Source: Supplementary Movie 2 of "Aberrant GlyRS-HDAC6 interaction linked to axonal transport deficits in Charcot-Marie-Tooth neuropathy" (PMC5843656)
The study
The authors work with mice carrying a dominant mutation in glycyl-tRNA synthetase (GlyRS), a model of the inherited peripheral neuropathy Charcot-Marie-Tooth type 2D. They study what mutant GlyRS does in peripheral nerves and film cargo in cultured sensory axons.

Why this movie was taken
It shows the mutant condition (Gars P234KY/+, postnatal day 12, no drug); Supplementary Movie 1 is the wild-type littermate counterpart. Dorsal root ganglion neurons were grown in a microfluidic chamber that separates cell bodies from axons. Nerve growth factor (NGF) tagged with the quantum dot QD655 was added to the axon side for about 3 h, then unbound label was rinsed off. The bright spots are QD655 signal, from endosomes carrying labelled NGF, here displayed in magenta. Live imaging of proximal axon segments, ×100 oil objective, 37 °C, 1 frame per s for 2 min (120 frames). It is a single tall, narrow panel. No scale bar or clock; which end faces the cell bodies is not stated.

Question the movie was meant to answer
How do NGF-carrying endosomes behave over time in axons of mutant neurons, including whether, in which direction, how fast and how continuously they move?

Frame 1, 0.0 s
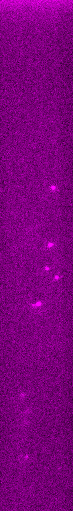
Sensory axons of these neurons carry survival signals from their terminals to distant cell bodies. In other work on sensory and sympathetic neurons, NGF binds TrkA at the axon tip, the complex is internalised, and the resulting signalling endosome is pulled by cytoplasmic dynein with dynactin along microtubules, whose minus ends point to the soma. In sensory neurons this transport is typically stop-and-go, with variable pauses (PMC4735336), as kinesins or tethers oppose dynein and motors detach. Because QD655-NGF was given only to the axon side, any labelled endosome in this proximal segment has most likely already been carried a long way retrogradely. The movie probes whether that transport persists, and how steadily, in neurons with one P234KY GlyRS allele; a defect could arise in motors, tracks or upstream signalling, and only comparison with wild type can show one.

At this instant the segment holds sparse cargo: about five bright endosomes and a few fainter ones, strung out along the unlabelled axons, so uptake and long-range delivery have occurred in the mutant. Their sideways offsets suggest more than one axon. The brightest, elongated signal is probably two neighbouring endosomes, because it is stretched across the axon and movement along the axon would not do that. Fainter ones may carry fewer quantum dots or lie out of focus. One frame cannot distinguish moving from paused endosomes.

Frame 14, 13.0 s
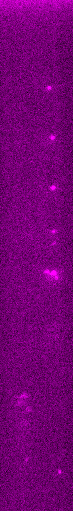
The mutant axons are actively transporting NGF endosomes, with very different behaviour among neighbours. One endosome advances in bursts: it hesitates at 4–5 s, passes a stationary one quickly by 7 s, nearly halts just beyond it at 8–10 s and then runs on. Its motor team, probably dynein, works on an intact track, but the hesitations around the stationary endosome fit local crowding or a change of microtubule. Stationary cargo can impede moving cargo in other neurons (PMC6823667); here the link is a guess. The bright elongated endosome (or pair) creeps the same way at roughly a third of the runner's average speed, closing on two endosomes that have hardly moved and now forming a tight cluster with them. Closeness does not show fusion or a jam.

A faint endosome further along also advances slowly. Far behind, another creeps forward until 10 s and then probably speeds up toward a dim stationary group. All clear net displacements share one direction, presumably retrograde, towards the soma. The slow or immobile endosomes may have few active motors, opposing kinesins or a tether. One stationary endosome vanishes and returns in place, likely quantum-dot blinking. Of two signals behind the runner's path at 13 s, one sits where a faint endosome flickered since 5 s, so it need not be a new arrival. Without wild type, none of this slowness can yet be attributed to mutant GlyRS.

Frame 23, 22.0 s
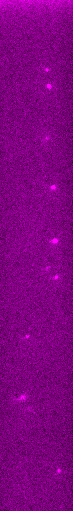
The mutant axons now show stop-and-go transport within single runs. The bright endosome leaves the tight cluster, advances for about six seconds, then stalls near 20 s. The two endosomes left behind stay put and flicker, so the cluster was a passing encounter, not fusion or a lasting jam.

Further along, one endosome closes quickly on a slower leader. Around 14–18 s each slips back slightly at a different moment, then both resume the shared, presumably retrograde direction, the follower stalling again by 21 s. These setbacks exceed the jitter of the stationary endosomes, so they probably are brief reversals, as when kinesin or slack in the dynein team momentarily wins. A shared obstacle is possible but unproven.

The endosome that crept up from far behind reaches the dim stationary group at about 14 s. A faint endosome leaves that group at 19 s on nearly the same line and runs fast, so it may be the same cargo released after a pause. Its line leads toward the path the brightest endosome took earlier, which fits the same axon or a closely bundled one. Two others stay immobile throughout. Such pauses and reversals also occur in healthy neurons, so any mutant effect lies in their frequency, which these few tracks cannot settle.

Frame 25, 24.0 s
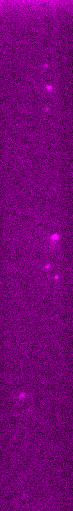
Neighbouring endosomes in the mutant axons switch independently between running, creeping and stalling. The fast endosome that left the dim group is still running at 23 s, though with a smaller step, then goes dark. Far ahead, a faint signal seen at 22 s is missing at 23 s and reappears further along the same line at 24 s. If this is one blinking endosome, its speed roughly matches the fast runner's, so fully engaged dynein is probably not confined to one cargo.

The bright endosome that stalled near 20 s edges forward again, mostly in the first second, so its motors probably remain attached. In the leading pair, the leader advances while its follower stalls or slips back slightly, widening the gap and arguing against one obstacle holding both.

Two long-immobile endosomes disappear at 24 s with no displaced partner nearby. Blinking of one or a few quantum dots explains this better than sudden departure; the brightest endosome, which stays lit, probably carries several.

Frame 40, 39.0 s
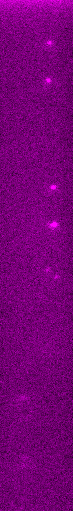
A fast endosome overtakes slow ones while most other cargo in these mutant axons stalls or creeps. The faint runner seen far ahead at 24 s catches the leading pair's follower by 25 s, lingers beside it for about two seconds, then runs past it and overlaps the leader at 30 s. Faint signals ahead of the leader at 31–32 s suggest that it passed the leader too. It keeps slightly to one side of both, so it probably uses another microtubule or a bundled axon, and dynein can drive it fully where its neighbours drag. The leader advances until about 32–34 s and then stops. The follower slips back, recovers, and hardly moves after 32 s, well apart from the leader, which suggests separate pauses.

The brightest endosome stalls until about 31 s, then creeps steadily in the shared, presumably retrograde direction, so its dynein probably stayed attached. A faint signal behind it at 34–36 s sits where a dim endosome flickered earlier, which fits held cargo better than a split.

The runner from the dim group relights at 25 s but now barely creeps, and dim signals at 30–38 s place it on the brightest endosome's earlier path. Its fast run had therefore ended.

The two immobile endosomes lost at 24 s reappear in place at 25 s, confirming blinking. Their persistence fits tethering or inactive motors, but not a mutant-specific cause.

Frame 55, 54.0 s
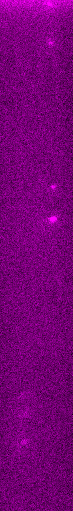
The mutant axons return from pausing to transport, but each endosome restarts on its own schedule. In the paused leading pair, the follower creeps until 42 s, runs rapidly to the leader by 44 s, then apparently passes it and continues more slowly, nearing the end of the segment at 54 s. One endosome remains exactly at the leader's pause site, so overtaking is more likely than a handover of places, although overlap at 44–46 s leaves identities uncertain. Dynein on the mover is probably productive while its neighbour stays tethered or weakly driven.

The brightest endosome advances until 44 s, then wavers without net progress, as opposing motors or a loose tether could produce. Behind it, the former runner that had slowed to a near standstill probably restarts after 43 s, passes the immobile pair by 46 s and stops again at 48–50 s, where a dim endosome was held before. Blinking leaves its track broken, but the sequence fits dynein that re-engages after a long pause.

Far behind, an endosome enters the segment at about 45 s, creeps, then accelerates several-fold from 52 s, while a dimmer one ahead of it also advances. Thus slow movement can precede a fast run and need not indicate a permanently defective motor.

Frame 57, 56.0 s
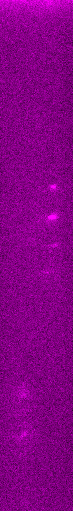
The mutant axons drop back from brief advances to stalling within about a second. The brightest endosome steps forward by 55 s, then slips slightly back by 56 s, while the endosome just ahead of it holds its place; this extends its wavering and fits dynein that pulls productively but is soon matched by kinesin or a loose tether.

Far behind, the rearmost endosome makes a clear forward step by 55 s and then stops, with perhaps a small setback, while a dimmer one ahead barely moves. The rapid phase there is therefore short-lived, or belonged to a different endosome among these dim signals.

The endosome nearing the segment's end is gone by 55 s and has probably left the field. The paused one behind it dims in place and disappears by 56 s, so blinking or defocus is likelier than departure. Two faint signals behind the brightest endosome are probably dim cargo becoming visible again rather than new arrivals: one lies where an endosome stopped at 48–50 s, the other beside the long-immobile pair.

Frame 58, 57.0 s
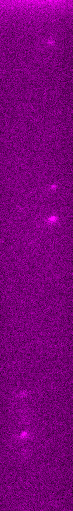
The mutant axons stay mostly stalled over this second, with no endosome making a clear forward run. The brightest endosome slips back a little again while the one just ahead holds its place, so the shift is not drift of the whole axon. Two small setbacks in a row fit dynein being briefly outpulled by kinesin, or recoil on a loose tether. The step is larger than the jitter of the stationary neighbour, but uneven blinking of several dots in one endosome could add to it, and it is not a sustained anterograde run.

Near the segment's end an endosome is visible again, probably the paused one lost at 56 s. That supports the earlier reading of blinking or defocus, and suggests it is still held at its pause site. The two faint signals behind the brightest endosome go dark together without displaced partners, which again fits dim, blinking cargo.

Far behind, the rearmost endosome brightens without advancing and the dimmer one ahead also stays put, so its earlier forward step has not grown into a run.

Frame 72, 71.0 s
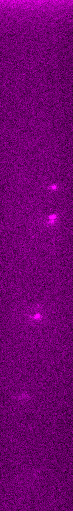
The mutant axons resume sustained transport, while endosomes already stalled along the same route stay held. The rearmost endosome barely moves until 60 s, then runs, probably lingers beside the dim stationary one at 63–65 s, emerges ahead of it by 66 s, reaches its fastest step at 69 s and keeps a fast pace to 71 s, although crowding there leaves its identity uncertain. This uneven build-up fits dynein meeting changing opposition or drag, perhaps local crowding beside held cargo. A dim endosome runs just ahead of it from about 65 s and loses ground to it. Another endosome, first clear further ahead at 59 s, speeds up, pauses at 68–69 s where cargo had stopped before, and reaches the rear of the brightest one at 71 s; the two adjacent signals show contact or overlap, not proven fusion.

Both runners head into the brightest endosome's path, so they probably share its axon or one closely bundled with it. Their line keeps slightly to one side of the brightest endosome's earlier track near the immobile pair, so separate microtubules or axons remain possible. Cargo can evidently pass paused endosomes here, and the stalls are more likely local to each cargo than a general block.

The brightest endosome wavers without net progress and the one ahead holds still. The paused endosome near the segment's end slips slightly back by 66 s, then fades, so departure is unproven.

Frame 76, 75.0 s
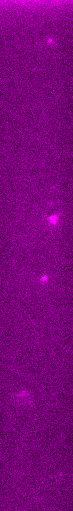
The mutant axons keep one endosome running continuously through an otherwise mostly stalled group. The runner advances in every frame toward the brightest endosome, easing slightly before 74 s and then covering about twice its previous step by 75 s. Dynein probably stays engaged throughout, with changing load or active motor number setting its speed, so sustained transport remains possible in the mutant. The dim endosome ahead of it merges with its signal at about 72–73 s, probably as it is overtaken.

The brightest endosome only jitters in place, and the one ahead holds position while fading, which suggests blinking or defocus. The brightest signal nearly doubles at 72 s, and a dim signal appears ahead of it from 73 s. Together these suggest that the endosome that reached its rear at 71 s has now passed it and slowed. A faint signal still behind at 72 s, probably another cargo, leaves identities uncertain.

Near the segment's end, an endosome reappears at 72 s and creeps forward several-fold more slowly than the runner. If it is the paused one, it had faded rather than left, and is moving again weakly. The dim rear endosome stays put.

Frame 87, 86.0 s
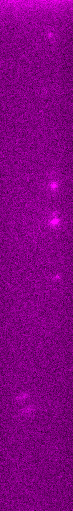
The mutant axons complete one fast retrograde-type run, and cargo gathers at the endosome held just ahead of the brightest one. The runner covers similar ground each second until it overlaps the brightest endosome at 79 s, so dynein probably stayed productive. A signal at the matching distance ahead at 80 s suggests it passed through. By 81 s it is no longer separate from the held endosome, so it probably stopped there.

The held endosome relights in place by 77 s, supporting blinking. The dim cargo that had passed the brightest creeps up to it by about 79 s, and from then on the signal there is broader. One dim signal seems to move beyond it at 79–80 s and is then lost. Stationary cargo can impede moving cargo in other neurons (PMC6823667); whether that happens here is a guess.

After 82 s the brightest endosome slips back over about three seconds while its neighbour does not, arguing against axon drift. This may be a slow reversal or tether recoil, although a dim arrival from behind may have taken its place instead.

Near the segment's end, the leader creeps forward more than ten times slower than the runner, probably under weak or opposed pull. One of the long-immobile pair relights exactly in place at 84–86 s, and so does a dim endosome behind the nearly stationary rear one.

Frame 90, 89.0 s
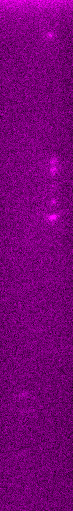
Several NGF endosomes gathered at one pause site now separate, two of them restarting in the shared, presumably retrograde direction. The signal just ahead of the brightest endosome resolves into two by 87 s and three by 88 s. The front one advances each second but by shrinking steps, while the next follows more evenly and narrows the gap. A much fainter signal remains near the original site at 89 s, probably held or dimmed by blinking. The paused cargo there was therefore several endosomes, probably including the arrivals of about 79–81 s. Their unequal restarts favour cargo-by-cargo control by dynein and tethers over release of a shared block.

The brightest endosome creeps forward slightly after 87 s, with no full run. A dim signal stands clear ahead of it at 89 s. Faint signals lay against its front edge at 86 and 88 s, so dim cargo there has probably moved off, and no fast, dark run from behind is needed.

The endosome near the segment's end goes dark and relights in place, and the rear pair flickers without clear transport; both fit blinking.

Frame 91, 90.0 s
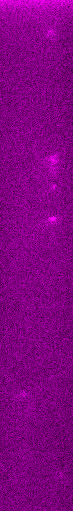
The mutant axons keep moving cargo away from the pause site in small, unequal steps. The front endosome of the separating group edges forward, while its follower is no longer distinct and only a diffuse trail remains behind the leader. The follower has probably closed most of the gap, or partly dimmed, so this is overlap and not evidence of fusion.

The dim endosome ahead of the brightest one disappears as a signal brightens at the original pause site. One fast retrograde-type run would explain both, but a very faint signal was already there at 89 s. A held endosome relighting while the other goes dark therefore fits equally well, and the run is unproven.

The brightest endosome slips back slightly, within its usual wavering, so its slight creep after 87 s has not become a run. The endosome near the segment's end steps slightly forward, consistent with weak dynein pull. The rear endosome holds still. A very faint signal far behind it, off to one side, lies where an immobile endosome flickered earlier, so it is probably that held cargo relighting and not new cargo.

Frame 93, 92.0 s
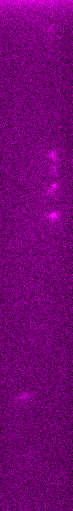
The brightest endosome shifts from wavering to a slow, directed creep: it steps forward by a similar amount in each of these two seconds while the endosome at the pause site ahead hardly moves. This extends the slight advance seen after 87 s and fits a dynein team that is still attached and now slightly outpulls its opposition, well below full-run speed.

The pause-site endosome stays in place and brightens, so at least one cargo is still held there. A dimmer signal appears just behind it at 92 s, either an arrival or a dark neighbour relighting.

The front endosome of the separating group barely moves at first, then makes a clearer step by 92 s. A weak signal left behind it lies where the diffuse trail was at 90 s, so that trail may have been a separate, lagging endosome.

Near the segment's end, the endosome goes dark and a faint signal returns slightly ahead, consistent with continued creep. The rear endosomes flicker without clear transport, and the very faint signal far behind goes dark again, as expected for a blinking, immobile endosome.

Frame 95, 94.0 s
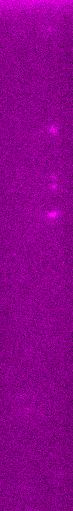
The front endosome of the separating group shifts from hesitant stepping into a sustained fast run in the shared, presumably retrograde direction. It covers nearly equal distances in both seconds, with steps much larger than the jitter of its stationary neighbours, so dynein is probably pulling with little opposition. The clearer step seen by 92 s therefore looks like the start of this run.

The weak signal it leaves behind shifts the other way, slightly by 93 s and more by 94 s, toward the endosome still held at the pause site. This may be a brief reversal, with kinesin or tether recoil winning over dynein, but the signal is so dim that two blinking endosomes could mimic it. Either way, the run was not a shared release.

The brightest endosome's creep has stopped, so its dynein is probably balanced or tethered again. The endosome near the segment's end goes dark and relights in nearly the same place, while the rear pair fades without visible departure, which fits blinking or defocus.

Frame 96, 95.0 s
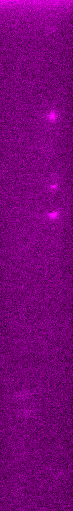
The front endosome of the separating group continues its fast run for a third second, with no sign of slowing, while every other visible endosome holds its place. It takes another large step in the shared, presumably retrograde direction and brightens as it goes, so its dynein probably remains engaged against little opposition. The brightening could be blinking or refocusing, and does not mean that it has gained cargo.

The weak signal that seemed to slip back toward the pause site is no longer distinct. It may have reached the endosome held there, which has not moved, or simply gone dark, so the reversal remains unproven.

The brightest endosome stays within its usual jitter, which confirms that its creep has stopped. The endosome near the segment's end fades almost completely, while the rear pair becomes faintly visible again near its previous sites, supporting blinking or defocus over departure there.

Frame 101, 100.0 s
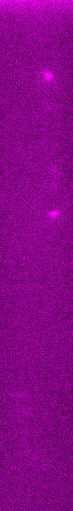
The front endosome's fast run ends here in an uneven slow-fast-stop sequence. It drops to smaller steps until 98 s, takes one clearly larger step by 99 s, then almost stops by 100 s while still bright. Its neighbours hold still throughout, so this is a change in the cargo's own drive. Dynein probably stayed engaged against varying load until a tether, opposing kinesin or loss of active motors halted it. One second of arrest cannot separate a pause from an end to transport.

At the pause site, one endosome stays put and dims by 100 s. The dim signal that had slipped back from the front endosome is visible just ahead of the pause site at 96 s and lies further forward again at 98–100 s. The simplest reading is one dim endosome that backed up for about four seconds, without passing the held endosome, and then turned forward. That would fit kinesin or tether recoil giving way to dynein, though it blinks off at 95 and 97 s, so two cargoes remain possible.

The brightest endosome only jitters. The rear pair and the endosome near the segment's end flicker in place, without clear transport.

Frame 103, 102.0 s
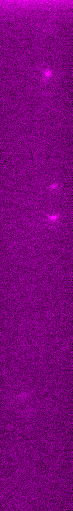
The brightest endosome slips back, away from the shared, presumably retrograde direction, barely by 101 s and more clearly by 102 s. The front endosome meanwhile edges slightly forward and then holds, and the pause-site and rear signals keep their places, so the axon as a whole is not drifting. Kinesin may briefly be outpulling dynein, or a loose tether may be recoiling; earlier slips of this endosome were corrected, and a single clear step does not make an anterograde run.

The front endosome stays close to where it stopped, so its arrest has now lasted about two to three seconds. That fits a pause with only weak remaining pull.

At the pause site, an endosome relights where a very faint signal already lay, so its cargo was probably held there while dark. The dim endosome ahead of it edges slightly forward at 101 s and is lost by 102 s. A jump back to the pause site is therefore less likely than blinking, and its slow forward creep is probably continuing. The rear pair only flickers.

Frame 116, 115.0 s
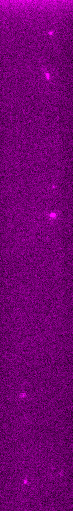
The front endosome ends its pause and resumes a fast run in the shared, presumably retrograde direction, so its arrest was temporary. It is moving again by 103 s, runs at a nearly constant fast pace to 106 s, slows by 108 s and is gone by 109 s, probably having left the segment. Dynein therefore probably re-engaged, or was freed from opposition, after about three to four seconds.

The dim endosome ahead of the pause site keeps creeping forward until about 107 s and is then lost, which supports one slow cargo recovering after its earlier backward slip. The brightest endosome recovers its own slip by about 104 s, then wavers forward and back without net progress, as expected for balanced motors or a loose tether. The pause-site and rear endosomes flicker in place.

Nearly all cargo blurs or dims around 112–114 s and is sharper at 115 s, so refocusing probably reveals endosomes already there. Of two in the front region, one lies close to the slow endosome long seen near the segment's end, and the other near the earlier arrest site. Far behind, one of two signals lies where an immobile endosome flickered before. The other, faintly visible at 113 s, may be new cargo.

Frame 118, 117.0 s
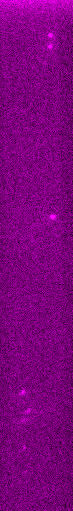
At least one NGF endosome in the front region runs fast in the shared, presumably retrograde direction, toward another that had paused there. The elongated signal behind the paused one at 115 s resolves by 116 s into two, both further forward, so it was probably two endosomes released at different speeds, each under its own dynein drive. By 117 s two signals sit close together near the pause position. The paused endosome, which has edged slightly back, has most simply been joined by the leading runner while the slower one went dark, although both runners may instead have arrived as the paused one dimmed or was passed.

The brightest endosome remains stalled, slipping back only slightly, within its usual wavering. The pause-site cargo goes dark, probably by blinking.

Further back, the rear endosome edges forward while two signals become distinct behind it from a diffuse patch. One of them lies where a dim endosome had long been visible, so refocusing is likelier than arrival for that one. The far-rear endosome disappears at 117 s, but the signal ahead of it was already faintly present at 116 s, so a fast run between them is unlikely.

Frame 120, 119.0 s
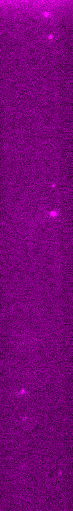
The mutant axons end the movie still mixing fast transport with stalling. In the front region, the signal at the pause position brightens and elongates at 118 s, which fits the leading runner catching up with the paused endosome. By 119 s one endosome lies well ahead while another remains near the pause position. Either of the two overlapping endosomes may have run on under strong dynein pull, in a step as long as the fastest seen before. The signal behind at 118 s lies slightly to one side, where the slower runner would be if it had been dark at 117 s. It has gone by 119 s; a jump from there to the forward position would be faster than any run seen, so that is unlikely.

The brightest endosome creeps forward in both seconds while the pause-site cargo relights nearly in place, so this is weak, productive pull and not axon drift. Behind it, one of the long-immobile pair relights at 118 s exactly at its old site and goes dark again, so it has probably been held for almost the whole movie. The rear endosome slips back and returns, its companions flicker, and another immobile endosome far behind relights.

The movie thus shows persistent, mostly one-way but frequently interrupted NGF transport; only wild type can tell how much is mutant-specific.

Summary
Sensory neurons internalise NGF with its receptor TrkA at axon terminals, and in other work dynein carries these endosomes along microtubules to the cell body. QD655-NGF endosomes in this proximal segment of mutant axons have therefore probably already travelled far. From 0 to 24 s some ran in bursts past stationary neighbours, while others crept, stalled or briefly slipped back. A runner overtook one or two slower endosomes at 25–31 s, and another passed a paused one at 44–46 s. The brightest endosome advanced until about 44 s, then wavered with little net progress to 119 s. Another endosome ran from 60 s to about 80 s over nearly half the segment and probably stopped beside a held endosome, where other cargo had gathered. From 87 s this group separated; its front member ran at 92–99 s, nearly stopped until 102 s, then ran again until lost after 108 s. At 115–119 s further cargo ran in the front region while neighbours held still. Dynein, opposing kinesin and tethers probably control each cargo separately, but the motors were not labelled. Blinking and focus changes interrupted many tracks.

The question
The movie partly answers it. In these mutant axons NGF endosomes do move, and sustained long displacements share one direction, presumably retrograde, although the soma end is not stated. Backward movements are short: brief slips at 14–18 and 101–102 s, a slip of the brightest endosome over 82–85 s, and probably a four-second backward excursion of a dim endosome at 92–96 s. Movement is discontinuous: the brightest endosome barely differs in position between 54, 95 and 119 s, and several endosomes relight at the same sites for most of the movie. Speeds differ about tenfold or more between creep and fast runs, but without a scale bar only relative speeds can be given. Compared with Supplementary Movie 1 (wild type), fewer endosomes here cross in long, fast runs and more are held: a signal recurs at the same place in the next frame for 0.58 of signals here against 0.27 there. This fits impaired transport, but these are single movies, that movie's frame interval is not stated, and signals are not independent. A proposed mechanism is mutant GlyRS binding HDAC6 and lowering microtubule acetylation (reported in PMC10243821); this movie does not test it.

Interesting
First, one site just ahead of the brightest endosome is lit in about three quarters of frames, almost without shift. A single tethered, blinking endosome explains this best. A runner hesitated around it at 4–10 s and other cargo gathered there at 79–87 s, so held cargo may act as a local obstacle, as stationary cargo can in other neurons (PMC6823667). Confidence is high for the fixed site and low for cause; longer kymographs with microtubule and mitochondrial labels would test it.

Second, endosomes apparently pass stalled ones along nearly the same line (6–7, 28–29, 44–46 and probably 80 s), suggesting that stalls do not block the axon. Some passers keep slightly to one side. Confidence is moderate, because bundled axons could mimic this. Sparse axon membrane labelling or electron microscopy would resolve it.

Third, the brightest endosome creeps and wavers for most of the movie while dimmer ones run. Larger or multi-dot endosomes might meet more drag or tethering, or be a different, less motile class. Confidence is low, from one endosome. Intensity against speed for many endosomes, with single-dot calibration and Rab5/Rab7 labels, would test it.

